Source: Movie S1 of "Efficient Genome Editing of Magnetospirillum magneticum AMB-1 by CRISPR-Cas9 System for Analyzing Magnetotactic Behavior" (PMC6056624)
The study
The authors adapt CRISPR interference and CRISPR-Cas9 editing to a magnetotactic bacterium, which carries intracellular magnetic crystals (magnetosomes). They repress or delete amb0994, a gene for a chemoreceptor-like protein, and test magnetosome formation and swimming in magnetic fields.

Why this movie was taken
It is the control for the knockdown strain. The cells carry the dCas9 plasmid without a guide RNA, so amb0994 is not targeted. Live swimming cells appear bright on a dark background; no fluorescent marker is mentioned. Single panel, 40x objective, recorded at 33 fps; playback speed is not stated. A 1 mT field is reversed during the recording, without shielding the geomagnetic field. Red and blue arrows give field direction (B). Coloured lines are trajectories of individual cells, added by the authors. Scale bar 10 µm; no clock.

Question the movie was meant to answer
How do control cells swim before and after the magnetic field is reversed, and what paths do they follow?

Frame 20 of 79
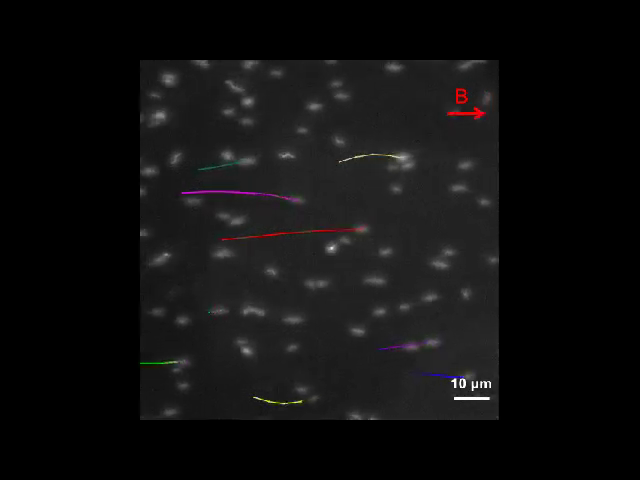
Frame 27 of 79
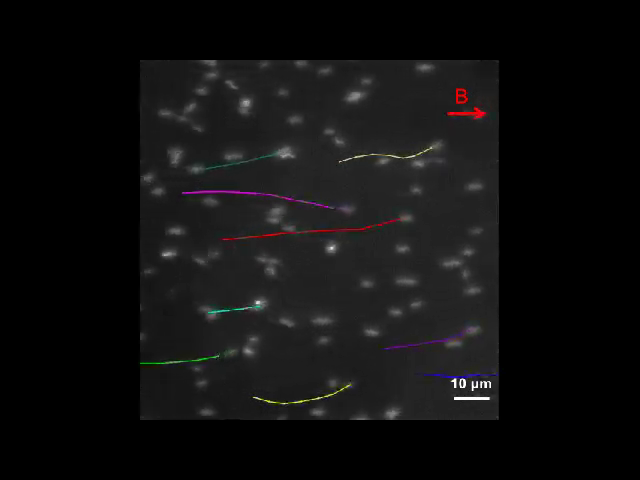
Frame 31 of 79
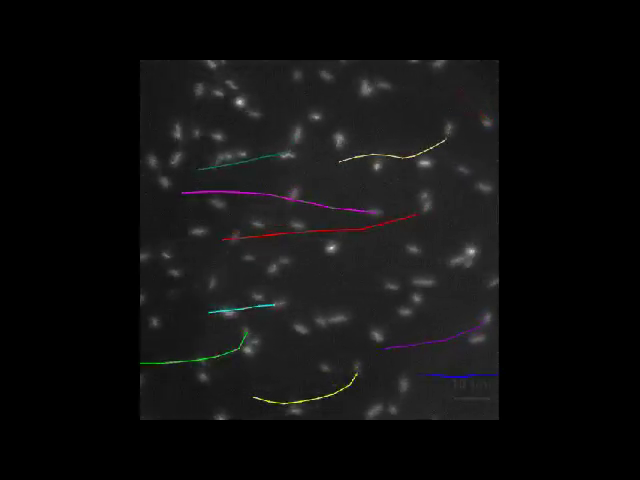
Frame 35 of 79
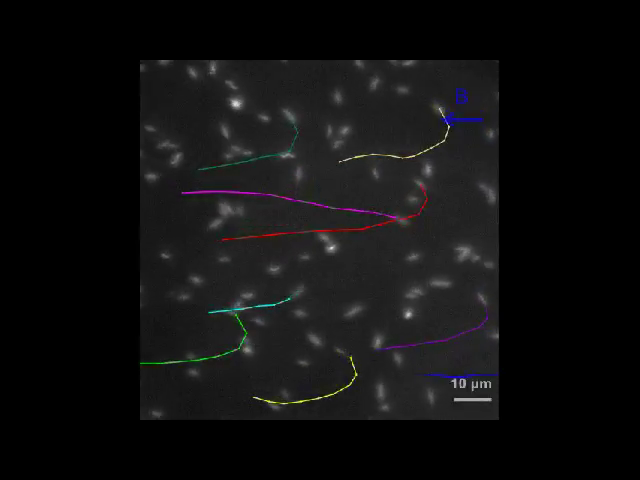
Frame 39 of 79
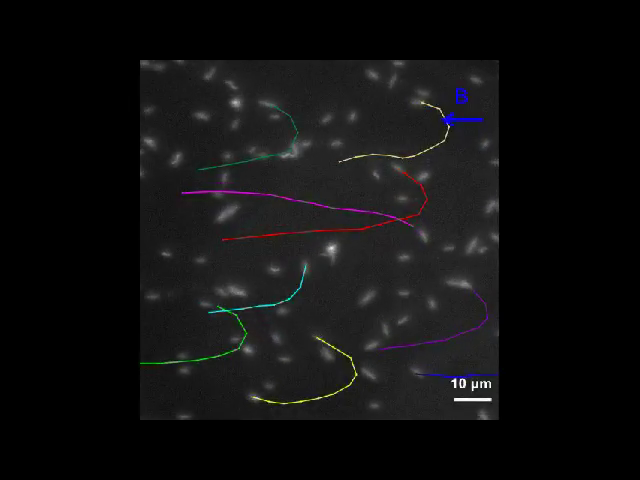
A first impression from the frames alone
Each cell may keep its own handedness: it leans to one side, turns to that side, and some then drift past the new axis to the same side. Frames: the cream, purple, yellow and green cells bend to the left of their travel before the turn and turn left. The cream cell clearly, and others slightly, then pass the new axis in the same sense. The magenta cell leans right, turns right, and first runs slightly to the right of the reversed axis (about frames 50-58) before weaving back. Established: cell rotation is overdamped, so inertia cannot cause overshoot, and flagellated swimmers near a wall tend to circle with a fixed handedness. Inference: a small persistent turning torque from wall drag, off-axis thrust or a misaligned chain would explain lean, turning side and overshoot together, without a magnetic sensory decision. The red and cyan cells do not clearly show the overshoot, so support is partial.

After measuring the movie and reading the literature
Lean before a magnetic U-turn is not handedness
Seven of eight traced bacteria lean to the side they later turn to, but only 4 of 10 untraced cells in the same movie and 1 of 9 traced cells in the sister movie do so, and the drift past the new axis is mostly the size of ordinary wobble, so lasting left- or right-handedness of single cells is not supported.

Magnetotactic bacteria are swimming compass needles: reverse the field and each makes a U-turn. The first reader saw traced control cells lean to one side, turn to it and drift past the new axis, and suggested lasting handedness. The deciding test, several reversals of one cell, cannot be run: each movie has one reversal. Distance from the glass is also unknown.

Part of the observation is real. Seven of eight complete drawn paths lean 3-12 degrees to their later turning side, and seven of eight have a segment past the reversed axis, cream and magenta by 21 and 17 degrees. But the population is itself tilted 3 degrees, and straight swimmers wander to a one-sided maximum of 7 degrees (median), a quarter beyond 12. Averaged over the path after the turn, only two of eight drawn cells are past the axis; the mean is -4.1 degrees.

Handedness requires signed lean before and after reversal to agree. It does not: r = -0.42 (N=8, S1), -0.47 (N=9, S2) and 0.016 (N=7 automatic tracks), none significant. After removing tracks that coincide with drawn paths, ten untraced S1 cells turn 5 left and 5 right, and 4 of 10 lean to their turning side (p = 0.84). In S2, a knockdown, all nine digitised cells turn right, yet one of nine leans that way (five if the shared tilt is subtracted).

Some measurements go against this reading. Net post-turn lean is positive in 4 of 7 automatic S1 tracks, 5 of 9 drawn S2 cells and 3 of 4 automatic S2 tracks. Drawn cells turn to a common side in each movie (8:1, one inferred, versus 0:9; p = 0.0004), so a shared bias is possible, although untraced cells are mixed. Passive shorter-arc turning would link lean to side, but untraced cells do not show the link (4 of 10, 4 of 7), so the cause of each cell's side is untested. Track 198 in a check proved to be an overlay line and 127 unclear; counts are corrected.

The S2 lean is probably cross-flow: swimmers in both directions drift image-up. This is inference, with 5-6 cells in the minority directions.

The source paper's Figures 4, 5 and S2 show speed, diameter, time and alpha without left or right; the S2 knockdown curve sits a few degrees above 180 without comment. The nearest paper opened, PMC3861366, says AMB-1 picks left or right at random at each reversal, the result the first reader named as refuting. What is left as new is only a small count. The handedness claim is not supported; a bias of a few degrees in some cells cannot be excluded.

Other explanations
(1) Persistent per-cell turning torque: needs signed lean before and after to agree; r is not positive in any set. For: cream, magenta, purple. About 0.07.
(2) Passive shorter-arc turning: predicts lean matches side. Fits 7 of 8 drawn S1 cells; not seen in untraced S1 cells, 4 of 10, or S2 drawn cells, 1 of 9 (5 of 9 after subtracting the shared tilt). Heading over 8 frames is a noisy stand-in for the 3D angle at reversal. It may operate, about 0.6, not shown.
(3) Shared cross-flow in S2 as the source of the lean there: swimmers in both directions, before and after reversal, move image-up (+1.12 +/- 0.11 N=44, +0.73 +/- 0.56 N=6, +2.11 +/- 0.58 N=5, +1.03 +/- 0.12 px/frame N=29), slow objects do not (these may be stuck to glass); bodies tilt 3.8 deg, headings 12.4 deg. About 0.65. In S1 small: +0.30 before, -0.06 after.
(4) Common turning bias from field geometry or one wall: drawn cells 8 L/1 R (one inferred) in S1 versus 0 L/9 R in S2, Fisher p = 0.0004, which speaks for it; but untraced cells are 5 L/5 R and 4 L/3 R (4/2 without track 127), which speaks against. Author selection may explain it. About 0.15.
(5) Sensory decision: untested.

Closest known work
PMC3861366 (opened, passages), nearest: AMB-1 under repeated reversals, each cell 'each time choosing a random direction (left or right)' (Fig 3A). Same species and test; it directly contradicts fixed turning side. Not covered in the passages read: lean or overshoot. What is left as new here: only small-sample counts showing no lean-side link among untraced cells.
PMC7987682 (opened, passages): simulated U-turns from overdamped torque balance; inclined moment gives helical paths.
PMC9365388 (opened, passages): wall and magnetic torques in MSR-1 in microtraps; other species and geometry.
PMC11293504 (opened, passages): AMB-1 tracks within 5.3 deg of the axis in plain medium, curved and wavy paths; no reversal test in passages read.
PMC6056624: source.

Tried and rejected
First tracker lost turning cells; replaced by peak tracking with filmstrip checks. Track 198 was an overlay line and track 127 unclear; several undrawn tracks pass through contacts (372, 446) or leave the frame part-way (281, 147, 165, 271). Population body axis during the turn was not used: ambiguous when cells rotate both ways. Fixed transverse field as the cause of the S2 turning side: rejected, since the shared image-up lean would send cells up while drawn cells turned down. Wobble baseline in a check crashed on S2 and was redone. The claim that lean-side agreement is passive was weakened after a check. Not tested: distance from glass, repeated reversals.

